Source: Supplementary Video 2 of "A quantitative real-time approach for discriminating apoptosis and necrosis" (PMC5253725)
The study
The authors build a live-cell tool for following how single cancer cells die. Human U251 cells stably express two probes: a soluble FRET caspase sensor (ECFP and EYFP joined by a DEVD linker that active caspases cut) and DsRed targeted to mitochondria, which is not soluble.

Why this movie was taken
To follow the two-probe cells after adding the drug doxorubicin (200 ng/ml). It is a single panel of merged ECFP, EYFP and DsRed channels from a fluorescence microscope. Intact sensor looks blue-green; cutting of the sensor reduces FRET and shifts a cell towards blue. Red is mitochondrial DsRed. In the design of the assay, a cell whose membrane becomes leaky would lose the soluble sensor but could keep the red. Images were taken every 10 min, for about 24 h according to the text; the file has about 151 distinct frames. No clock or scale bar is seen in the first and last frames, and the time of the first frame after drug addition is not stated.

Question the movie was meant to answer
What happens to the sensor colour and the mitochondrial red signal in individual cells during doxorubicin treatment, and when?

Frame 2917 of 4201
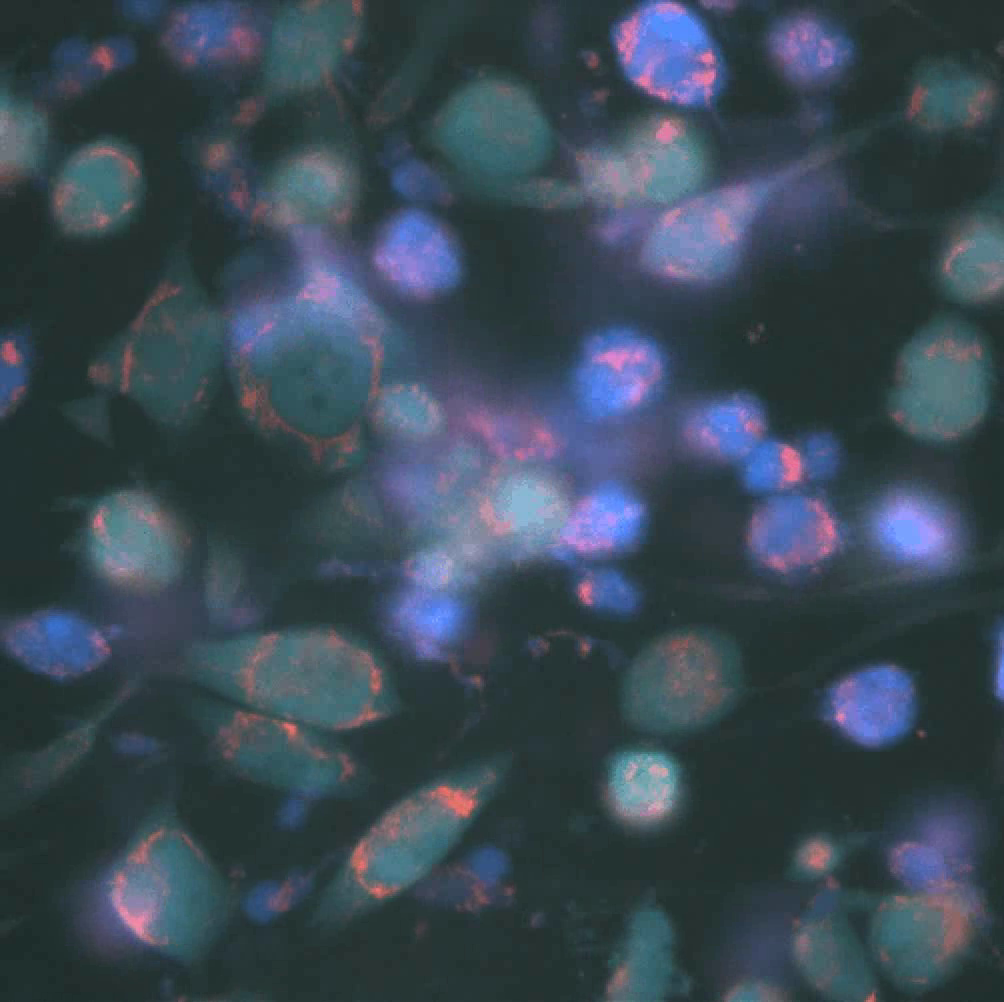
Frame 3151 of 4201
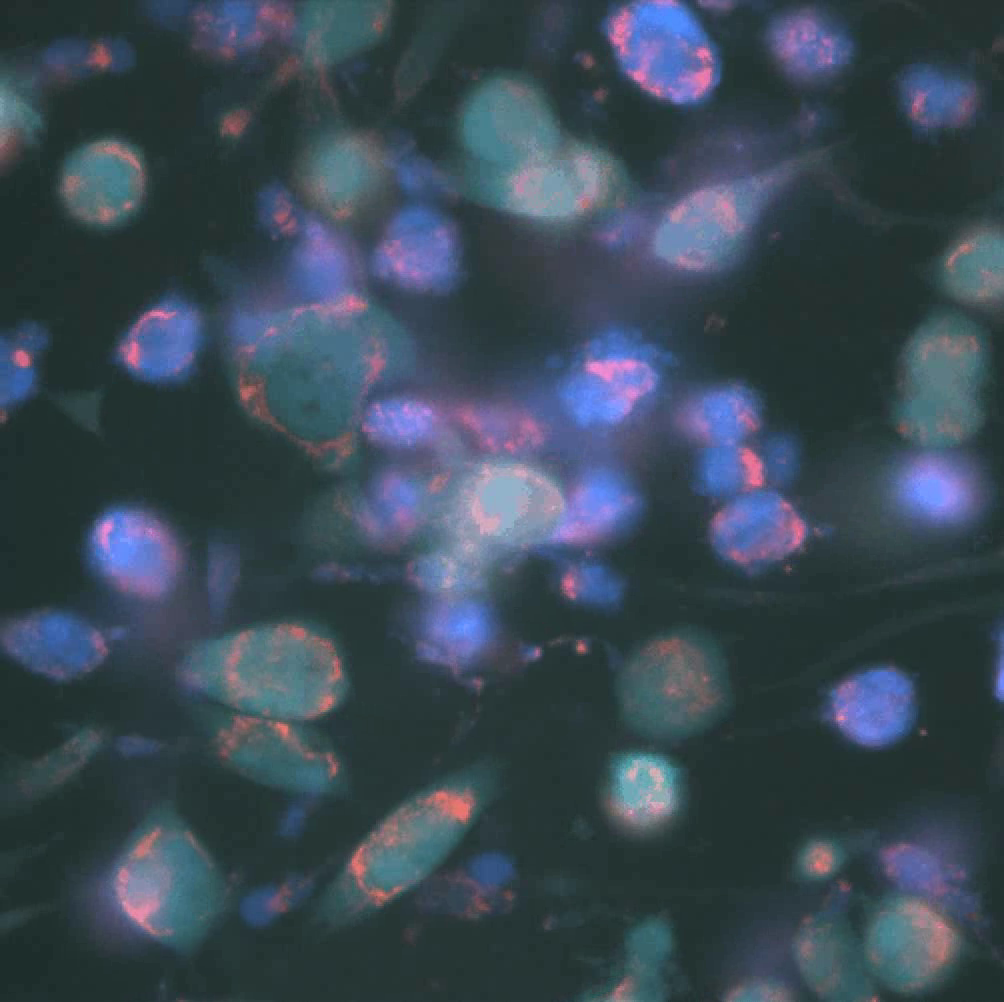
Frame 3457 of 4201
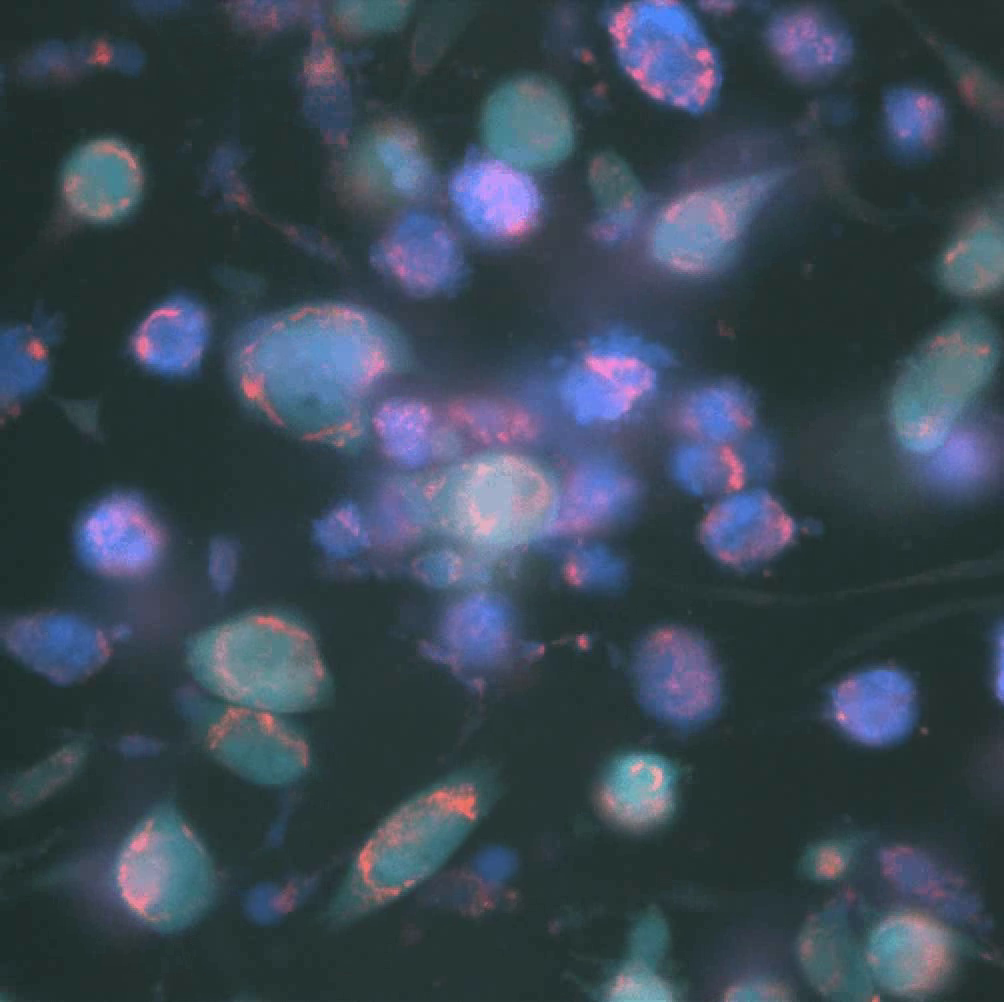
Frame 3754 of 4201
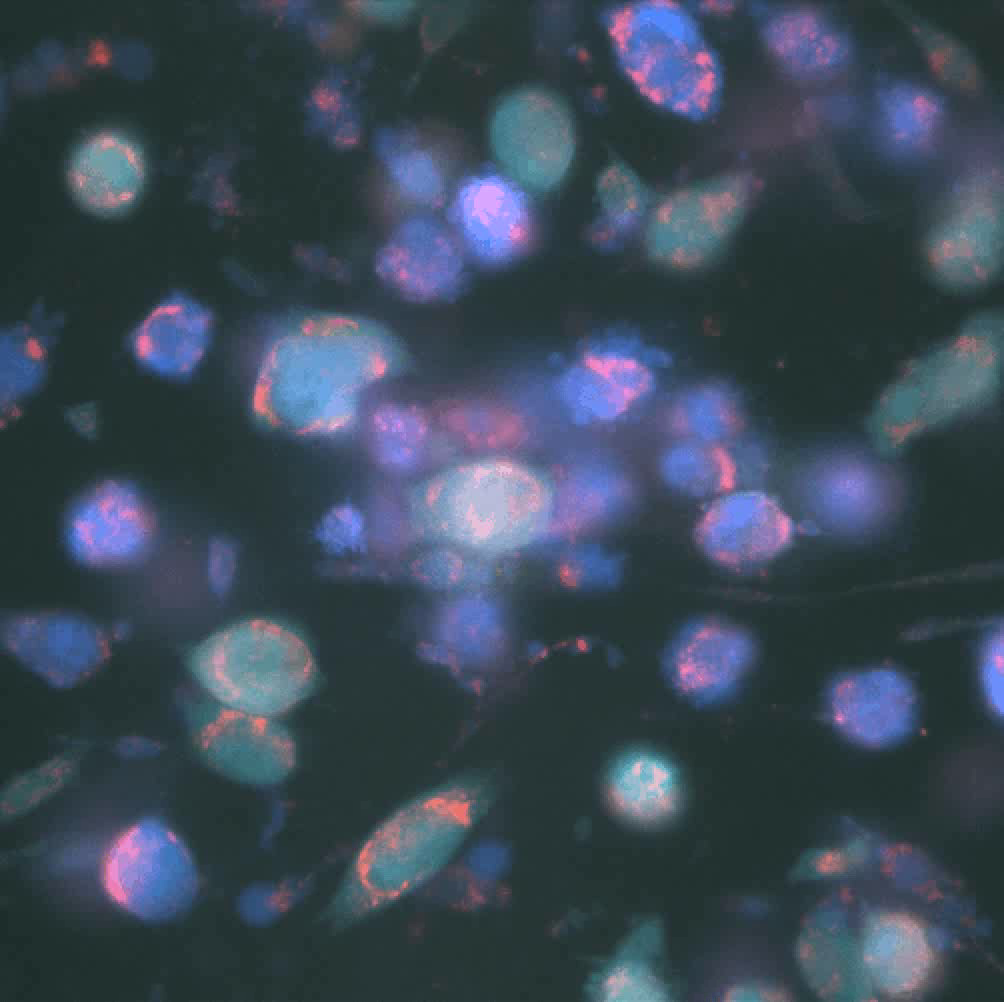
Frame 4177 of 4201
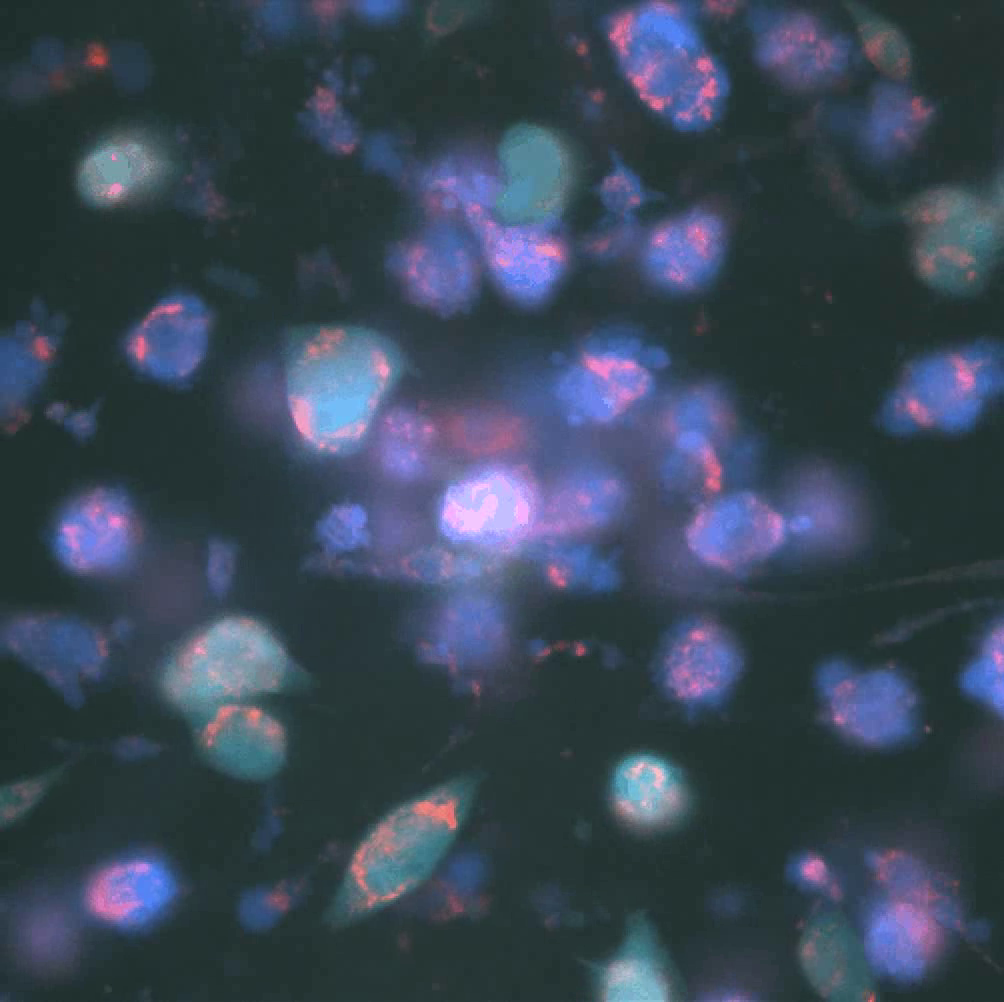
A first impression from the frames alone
A cell dead for hours abruptly changes a second time. Seen: this cell switched and contracted by about frame 2917 and then looked almost constant, with a mottled dim sensor and a sharp DsRed rim, through frame 3699. By frame 3754 its sensor is brighter and paler with a lighter edge and its DsRed rim is less sharp. By 3938-4177 it is a smooth lavender ovoid drawn toward its bleb, with mostly diffuse red. Neighbouring dead bodies do not change with it, so a whole-field focus jump is unlikely. Inference: this could be a late step after caspase activation, such as swelling before membrane failure or release of matrix DsRed when inner mitochondrial membranes break, without loss of the soluble sensor. A body sliding over it, or the sphere tilting, would look similar.

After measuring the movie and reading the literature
Drifting blurred cells fake a second death change
A dead cell that seemed to brighten and smooth out hours after dying was mostly lit by two blurred cells drifting over and beside it, so most of the change is very probably not a new step in its death.

The question is whether a cell that has already switched on caspases and contracted goes through a later step in which its sensor brightens and its mitochondrial red becomes diffuse.

What speaks against my reading comes first. The total green excess is not conserved as the blurred body meets the sphere. The gain inside the sphere is larger than in the ground around it and has a sharp edge, so plain addition of haze is incomplete. After frame 3937 the fine red contrast falls to 0.72 of its earlier value, below all four comparison bodies. There is no z-stack, so depth is untested.

The brightening itself is real. The body rises to 1.55 at frame 3873 and is 1.22 at 4177; four of four comparison bodies stay at or below 1.10. It is gradual, over seven or eight images. During this rise the red pattern keeps 0.91-0.96 of its contrast, so the softening at that stage is dilution by diffuse light.

That light comes from outside. A blurred patch with the green excess of uncleaved sensor drifts in from the right. At 3697 it is strong in the empty ground at the upper right while the sphere is almost unchanged. The excess then fills the upper-right half of the sphere, then both halves, and at 3905 is stronger at the lower left, inside and outside the cell. A change belonging to the sphere would not be expected to cross the ground around it. By 3937 the green excess is gone and purple-blue light remains. I infer, but did not test, that the overlying cell cleaved its own sensor.

A second blurred body, purple, drifts in behind the satellite bleb, and the bleb brightens as it arrives. The tip of a teal cell looks bright and pale near the same blob and returns to ordinary teal when it has left. So three of three objects met by these two bodies brighten. After subtracting surrounding light, the sphere's signal is 160 before, 223 at the peak and 153 at the end: no lasting rise is needed.

The late loss of red contrast could be a small real change under the overlay, blur from the overlying body, or slight tilt. I leave it undecided.

The paper reports no such event. Its 24 h panel shows the blurred purple disc touching this body, and where it shows secondary necrosis the sensor is lost, the reverse of this cell. The other movies opened cannot test it. Neighbour light distorting widefield intensities is already described in bacteria.

Verdict: a projection artefact, about 88% likely, in one cell.

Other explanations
1. A live uncleaved cell touching or wrapping the dead body, then cleaving its own sensor: about 5%. For: green excess grows from cap to ring over 3721-3841, sharp rim. Against: no second in-focus outline; the near side loses the excess while the far side keeps it. It is still a second cell, not a second change.

2. Late swelling or matrix-DsRed release as cause of the whole change: about 3%. For: red contrast falls after 3937 to 0.72, area up about 10%. Against: contrast is 0.91-0.96 during the brightening; blue and green rise as well; the light starts outside the cell. A small late red change underneath the overlay remains possible.

3. Membrane failure or pH recovery brightening EYFP: about 2%. For: green rises strongly at 3753-3905. Against: it enters from one side and reverses in one image; sensor retained.

4. Whole-field focus or exposure change: about 1%. Against: 4 of 4 isolated bodies do not rise like it. A shared dip at 3961 is field-wide.

5. Compression or repeated frames: about 1%. Frames repeat, but distinct images change progressively.

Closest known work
PMC11368818 (opened): nearest. In bacterial colonies under widefield, light from neighbours ('light bleedthrough') and projection distort a cell's apparent intensity. Same kind of cause; differs in being microbes packed side by side, simulated and measured, not a moving defocused cell over a dying mammalian cell. What is left as new is only this instance, an imaging caution.
PMC5253725 (source, opened): same cells; describes secondary necrosis as sudden sensor release after cleavage, not seen here.
PMC7886194 (abstract only): widefield cannot reject out-of-focus light; same principle.
PMC8720079 (abstract only): GSDME-driven secondary necrosis; the biology the first reader's idea would need.
No paper on cells acting as lenses was found in two searches.

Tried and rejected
Automatic scan of 51 dead-body seeds for other late brightenings: dropped, as trackers jumped between touching bodies and included live cells; replaced by 4 hand-picked bodies, so the comparison is small and chosen by eye.
Flux conservation as a test of transit: failed.
My first statement that the red rim was kept throughout: narrowed after a check, which shows loss of contrast after 3937.
Round live cell at upper left: brightens 240 to 342 while a haze grows on its upper-right side, 4 to 40. The haze is weaker than the gain and the cell also shrinks, so it is not counted for the artefact.

